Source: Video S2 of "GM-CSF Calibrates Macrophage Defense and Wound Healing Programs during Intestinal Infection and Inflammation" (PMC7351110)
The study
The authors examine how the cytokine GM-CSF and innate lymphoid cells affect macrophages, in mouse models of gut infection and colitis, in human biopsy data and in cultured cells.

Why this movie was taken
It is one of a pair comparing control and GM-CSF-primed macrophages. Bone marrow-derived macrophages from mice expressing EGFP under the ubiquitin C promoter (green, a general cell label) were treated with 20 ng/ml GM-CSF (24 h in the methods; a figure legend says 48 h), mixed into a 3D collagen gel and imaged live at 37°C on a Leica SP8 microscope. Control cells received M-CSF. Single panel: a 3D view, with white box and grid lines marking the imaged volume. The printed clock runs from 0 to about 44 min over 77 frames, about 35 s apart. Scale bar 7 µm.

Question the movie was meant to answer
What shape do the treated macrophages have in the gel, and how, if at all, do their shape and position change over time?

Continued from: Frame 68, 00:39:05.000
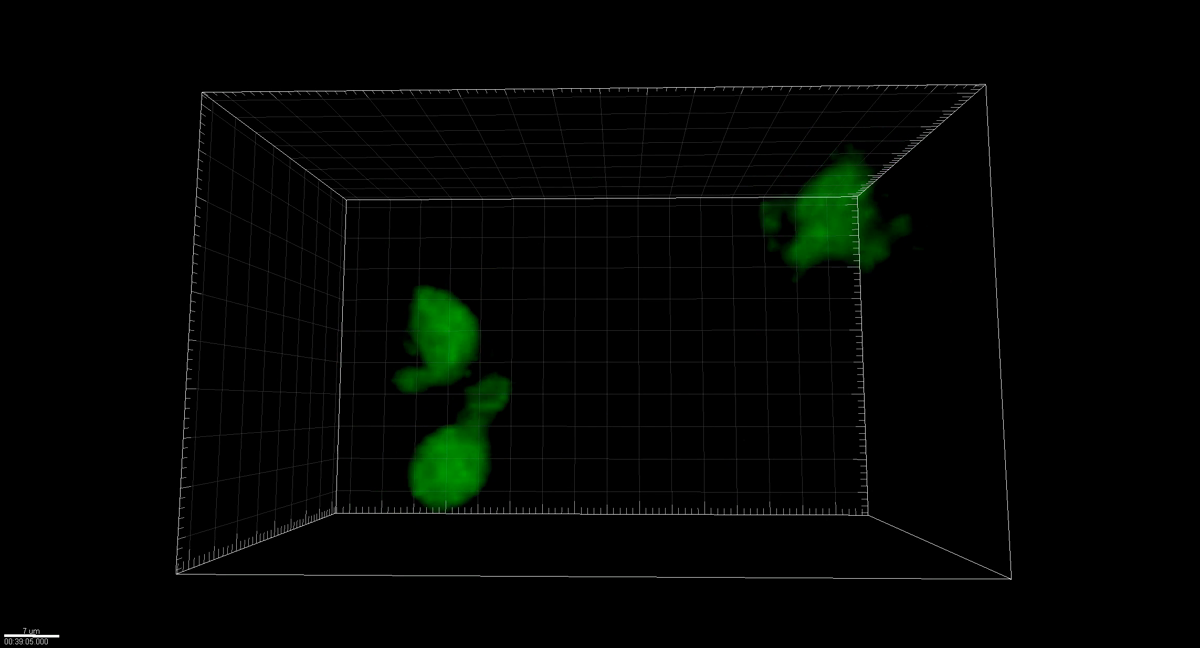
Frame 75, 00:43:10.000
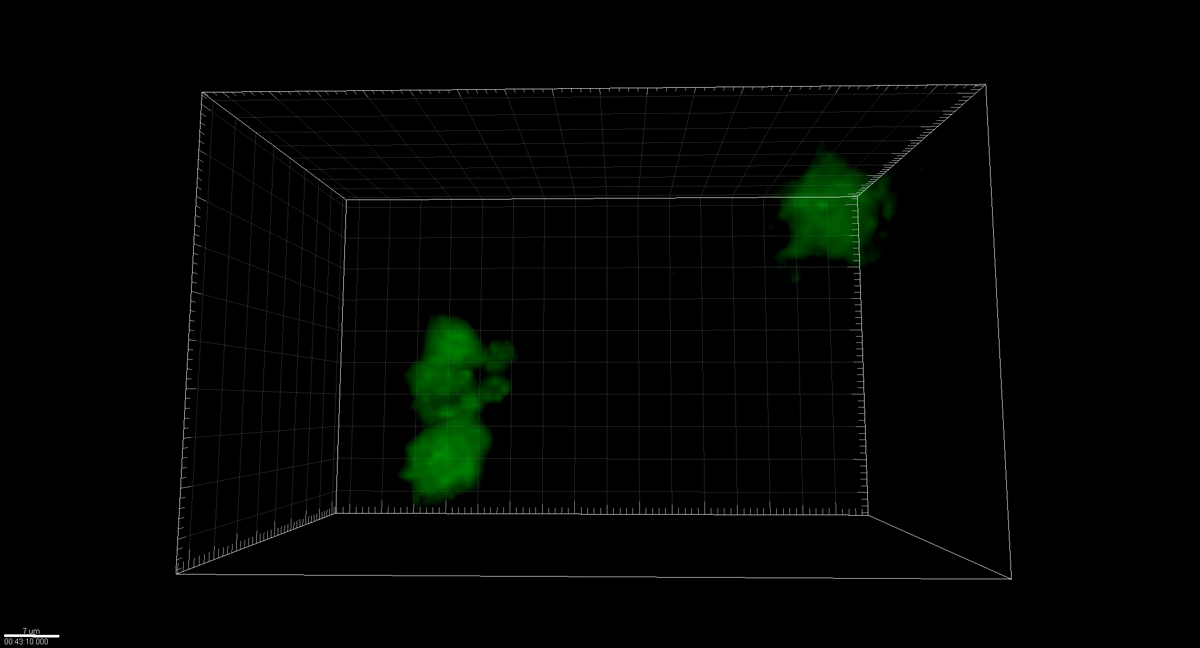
The upper macrophage shifts its bulk toward its neighbour while the two stay joined, ending in the broadest apparent junction so far. The lower cell's club reaches the upper cell at 39:40, and an EGFP link is then present in every frame to 43:10, over three minutes. This is the longest apparent contact yet, so adhesion is more plausible than in the earlier brief touches, though overlap in depth could mimic it.

By 40:50 the club shortens onto a wider base while the upper cell extends a flank process beside it. By 42:00 the two form an arc around a dark space as the lower body rounds up, so the arc's ownership is unclear. It breaks into islands 35 s later, which fits interlaced processes or a transient ruffle better than completed uptake.

The upper cell's opposite foot becomes a thick arm by 42:00, then is absorbed as a lobe spreads toward the lower cell. By 43:10 a mottled mass bridges the gap. Between 39:05 and 43:10 the upper cell's far end advances about 4 µm and its bulk follows, while the other two cells move about 1 µm or less, so this could be a short grip-and-pull step. It is not yet sustained travel.

The lower cell withdraws a brief basal point; the far cell draws its arms into a compact, frayed mass, though continued EGFP dimming may hide its thinnest arms.

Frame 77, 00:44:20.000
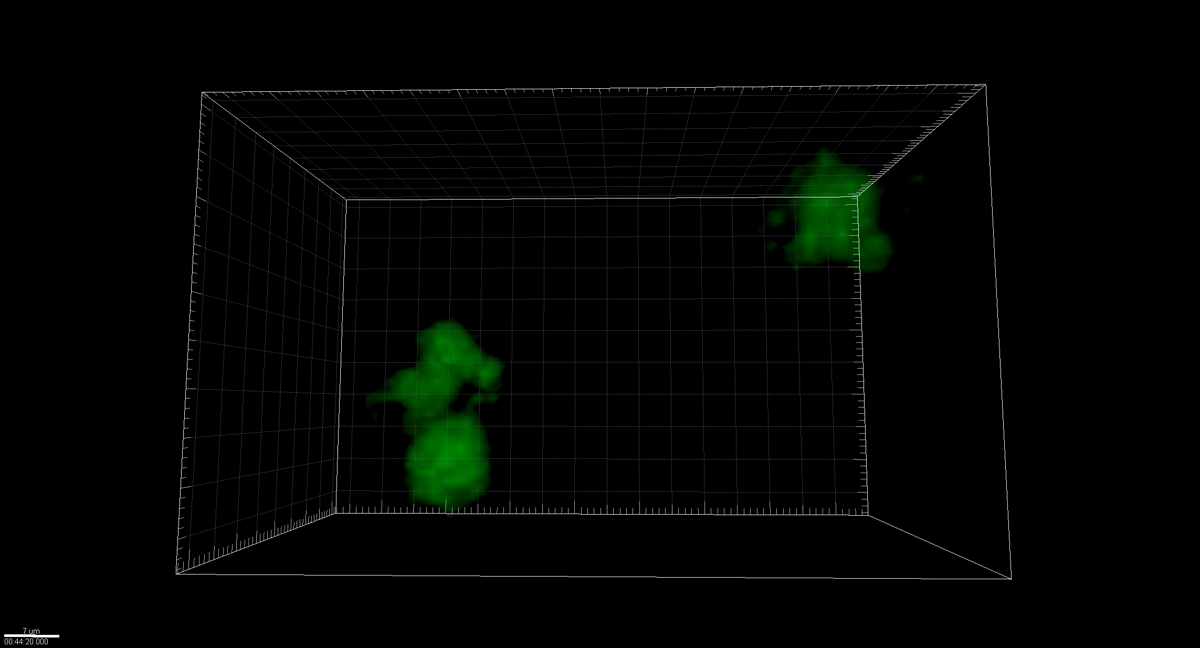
The upper macrophage diverts its cytoplasm from the junction into a sideways arm, so its shift toward the neighbour does not become sustained travel. A flank process gains roughly 3 µm within 35 s, then about 1–2 µm more as its tip thins into a hook, probably by actin-driven extension. On the opposite flank, one knob gains a visible neck and becomes a broad attached lobe, so it was tethered, while the other thins to a sliver. The mottled bridge opens around a dark gap, yet EGFP still joins the cells along one side. The link present since 39:40 has thus outlasted every earlier one, at nearly five minutes; true adhesion remains unproven because the cells may overlap in depth.

The lower macrophage raises a brief side knob, then absorbs it and rounds up, probably by cortical contraction. The far cell re-forms lobes and apparent islands, probably on dim necks.

Over 44 minutes these macrophages stay irregular and remodel within a minute or so, with little net travel. Competing protrusions and short-lived grip would explain this, but attributing it to GM-CSF requires comparison with control cells.

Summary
Three macrophages, presumably GM-CSF-primed, continually rebuild their edges in collagen while their bodies travel little. EGFP shows cell shape only; actin, myosin and adhesions are inferred. Protrusions probably arise by actin assembly, fill with cytoplasm, then retract by actomyosin contraction when grip is weak or brief.

The upper macrophage starts lobed, stretches from about 12 to 18 µm along the line toward its neighbour by 7:35, and forms one dominant axis at 11:05, which it abandons by 13:25. It is compact at 22:45, star-shaped at 28:00, drawn sideways at 30:20 and spindle-shaped at 37:20. From 39:05 to 43:10 its bulk moves about 4 µm toward its neighbour, but by 44:20 it is extending sideways again. Earlier links between the two neighbours break within about two minutes; the last, from 39:40, is still present at 44:20.

The lower macrophage repeatedly returns to a rounded body between short-lived lobes, including a club about 8 µm long at 39:05. The far cell cycles through arms, loops and frayed lobes. Many changes take only 35–70 s, so competing protrusions rarely become a lasting front.

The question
Largely answered for shape, less so for travel. These macrophages are irregular and changeable, ranging from nearly round to lobed, branched, star-shaped or spindle-shaped. Protrusions of several micrometres come and go within minutes, often within 35–70 s. Frames at 0:00, 11:05, 22:45, 30:20 and 44:20 show the range of shapes. Comparing 0:00 with 44:20, the upper and far bodies end only about 3–4 µm away in projection and the lower about 1 µm, all less than a cell diameter. All three cells jump together by 1–1.5 µm around 29:45, 30:20 and 32:05, so gel or stage movement contributes; perspective and depth also limit these estimates, and EGFP dims by about a third after 35 min.

In the companion movie, which by file order should be the M-CSF control, three cells visible almost throughout stay nearly round for about 50 min, with only small bumps. Their outlines typically fill 94–97% of the convex hull, against 79–90% here, and the contrast holds at matched magnification. This supports GM-CSF-primed cells being more irregular and more active at their edges, but with three measured cells on each side and no treatment labels it cannot prove that GM-CSF is the cause. Bodies travel little in either movie.

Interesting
1. Thin spikes often precede thicker arms (12:15–13:25, 25:40–26:50). This could mean actin builds a scaffold that cytoplasm then fills; moderately sure. Image Lifeact with a membrane marker at intervals of a few seconds, and inhibit Arp2/3, formins or myosin II; primary blebs should initially lack actin.

2. The two neighbours repeatedly link and part (7:35, 13:25, 34:25, 38:30), then stay joined from 39:40 to the end. This could be attraction with adhesion that finally holds, chance, or overlap in depth; low confidence. The long last link weakens a simple rule that contact triggers retraction. Label neighbours in different colours, compare reach direction with randomized angles across many pairs, and block candidate chemokine receptors.

3. Arms curve around dark spaces that then open without a visible vacuole (16:20, 23:55, 42:00). They may be ruffles or may embrace collagen fibres; I am fairly sure completed uptake is not shown, but unsure which explanation holds. Image collagen by second-harmonic or reflection microscopy with fluorescent dextran, which would reveal fibres inside loops or newly internalized fluid.

